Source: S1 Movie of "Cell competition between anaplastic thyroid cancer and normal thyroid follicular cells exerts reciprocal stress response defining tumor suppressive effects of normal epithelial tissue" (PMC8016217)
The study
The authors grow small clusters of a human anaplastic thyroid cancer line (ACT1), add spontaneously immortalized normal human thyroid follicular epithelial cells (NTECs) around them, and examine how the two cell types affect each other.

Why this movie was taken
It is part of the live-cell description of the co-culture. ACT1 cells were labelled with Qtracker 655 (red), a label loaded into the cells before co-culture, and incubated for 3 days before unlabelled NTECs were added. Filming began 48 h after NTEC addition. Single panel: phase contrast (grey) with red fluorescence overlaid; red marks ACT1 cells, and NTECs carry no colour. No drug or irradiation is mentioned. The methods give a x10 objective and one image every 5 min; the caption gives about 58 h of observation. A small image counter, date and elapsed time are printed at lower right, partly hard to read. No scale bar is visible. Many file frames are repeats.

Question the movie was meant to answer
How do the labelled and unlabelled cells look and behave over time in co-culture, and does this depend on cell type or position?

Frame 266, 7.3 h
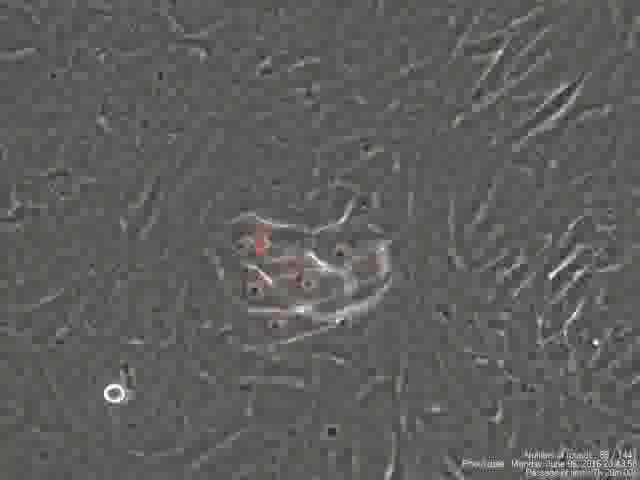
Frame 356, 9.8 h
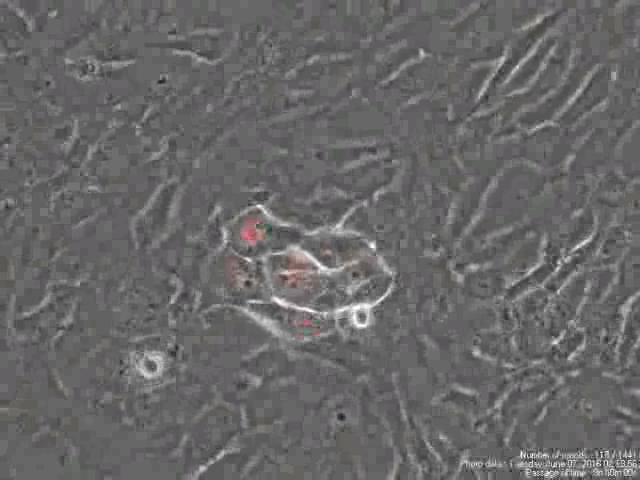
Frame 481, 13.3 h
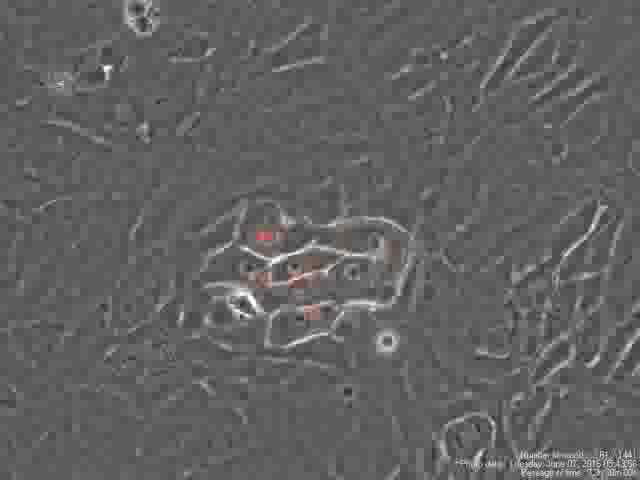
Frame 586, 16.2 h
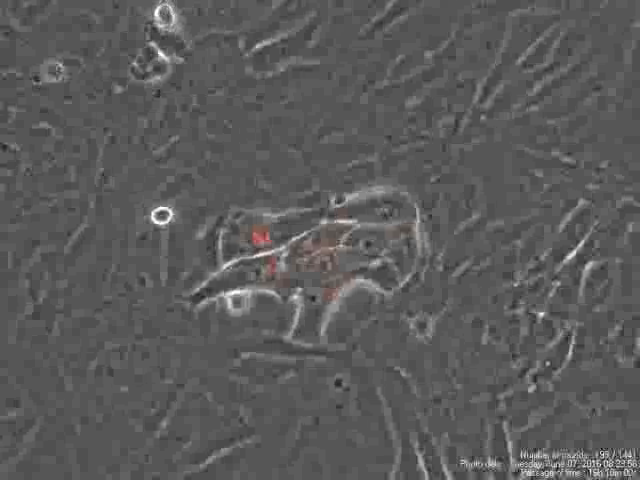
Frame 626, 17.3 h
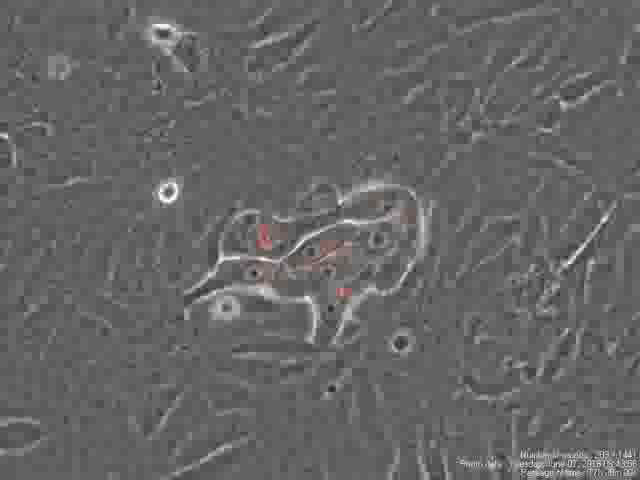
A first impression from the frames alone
Unlabelled neighbours die repeatedly at the cancer island's border while the labelled cells survive. Seen: apparently unlabelled cells touching the margin become granular, bleb, condense into refractile spheres and do not divide (about 7.4-8.1, 12.8-13.8, 17.7-18.9, 33.4-34.0, 44.9-45.5 and 51.0-51.5 h). No clearly Qtracker-positive cell does this. My notes count about 16 of 28 followed bodies as starting at the margin or cleft, a small part of the field, though that strip was watched most closely. Established: blebbing then condensation is typical of apoptosis, and contact-dependent loss of one cell type is known from cell competition in other epithelia. Inference: contact with, squeezing by, or short-range signals from ACT1 cells may kill normal neighbours. Crowding alone or loose corpses trapped at the edge remain alternatives; trapping does not explain blebbing that starts in place.

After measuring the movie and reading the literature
Normal thyroid cells die beside cancer cell cluster
In this one field, 18 of 28 clear deaths of unlabelled normal thyroid cells began at or close to the edge of a small cancer-cell cluster, and none of the 28 carried the cancer label; the source paper itself reports this.

Two tests that the causal claim needs could not be run: a death rate per normal cell, because nuclei in the sheet cannot be counted in this phase film, and a comparison with normal cells alone or around an inert obstacle, because no such film exists. What follows is about one field.

The film shows a small island of labelled anaplastic thyroid cancer cells in a sheet of unlabelled normal thyroid cells. As the first reader said, unlabelled cells at the margin turn granular, bleb and become bright spheres without dividing, at about 7.4-8.4, 17.8-18.8, 33.2-34.1, 44.9-45.5 and 50.9-51.7 h.

I ran two detectors over the whole field and sorted the candidates by eye, not blind. Of 28 clear deaths, 18 began within 50 pixels of the traced island, 14% of the unlabelled area. No site carried appreciable cancer label. Twenty-three divisions all lay farther than 50 pixels away, though divisions are harder to find at the bright edge.

Several results limit this. Ten of 28 deaths began farther out, including the first. If normal cells were about six times denser beside the island, the excess would no longer be significant; leaving out events on the outline itself leaves 8 of 18 within 50 pixels, which twofold crowding could nearly explain. In the second movie the averaged late caspase signal is strongest around the cluster, but green also appears over its centre and round bodies are enriched near it in only some frames.

The best reading is apoptosis of normal cells favoured at the cancer border. Trapped corpses do not explain blebbing that starts in place. Contact, short-range signals and compression are not separated. Normal cells gather and pack round clusters, and the authors report no such deaths with growth-arrested normal cells, which gives crowding a likely part. Phosphorylated ERK is commonest near the cluster, with wide error bars and many positive cells far away; I found no inhibitor experiment, so its role is untested.

The finding is the paper's own: its abstract, text, Figs 3 and 4 and S4-S7 report it, citing this movie. Border-limited loser apoptosis was filmed earlier in U2OS sub-clones, with a stronger per-cell analysis. What remains as mine is small: a distance-by-area count in one field, and two deaths before the roughly 12 h in which the paper says none were detectable. Interest is low.

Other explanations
1. Crowding alone, with the island only an obstacle or gathering point: not excluded, about 25%. For: NTECs gather round clusters in S1 Fig and pack and elongate there in S12 (33); the authors invoke compression (18); irradiated, non-growing NTECs are reported without such deaths (20). Against as a mere headcount effect: about 6-fold density would be needed (39); S5 and S12 do not look that packed by eye (15, 33).
2. Loose corpses trapped at the edge: under 5% for the counted events, which were chosen for onset in place (9, 19, 25, 30); spheres do linger and drift, so counts of bodies by frame are unsafe.
3. Dying cells are weakly labelled ACT1: under 5% as a general account (29; paper's markers 15, 17). Not excluded for single cleft deaths (frames 669, 1205), because Qtracker is punctate and total red falls during the film (29).
4. Mitotic rounding: rejected; divisions give two spread daughters and were listed apart (19).
5. Observer or contrast bias toward the edge: reduced by whole-field detection, not removed.
6. Phototoxicity or spent medium: no reason to give this distance profile; could feed the far deaths.

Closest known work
PMC8016217 (opened; source): same movie, same claim; left over is only a distance-by-area count in one field. PMC4511643 (opened): U2OS sub-clones, time-lapse of spot co-cultures, over 5,000 cells; loser apoptosis rises only in cells inside the spot or touching winners. Same: apoptosis of one line next to another. Differs: sub-clones of one line, per-cell contact analysis, stronger than mine. PMC8137148 (opened): MDCK wild-type against scribble-depleted; separates density-driven death, which can occur far from the border, from contact-driven death. Gives the two rival readings; other cells, mainly a model.

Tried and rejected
LoG blobs and loose ring tracking mostly followed island edges and nuclei; not used for counts. The unfiltered granularity list (943 candidates) was too noisy; the stricter cut gave 106. Checks: no exact duplicates among kept frames. Outline shift of 15 px leaves the result (22); dropping events <5 px from the outline weakens it to 8 of 18 (22), and assumed crowding of about 6-fold removes it (39). S2 body counts gave mixed support (23). A rate per NTEC could not be measured.

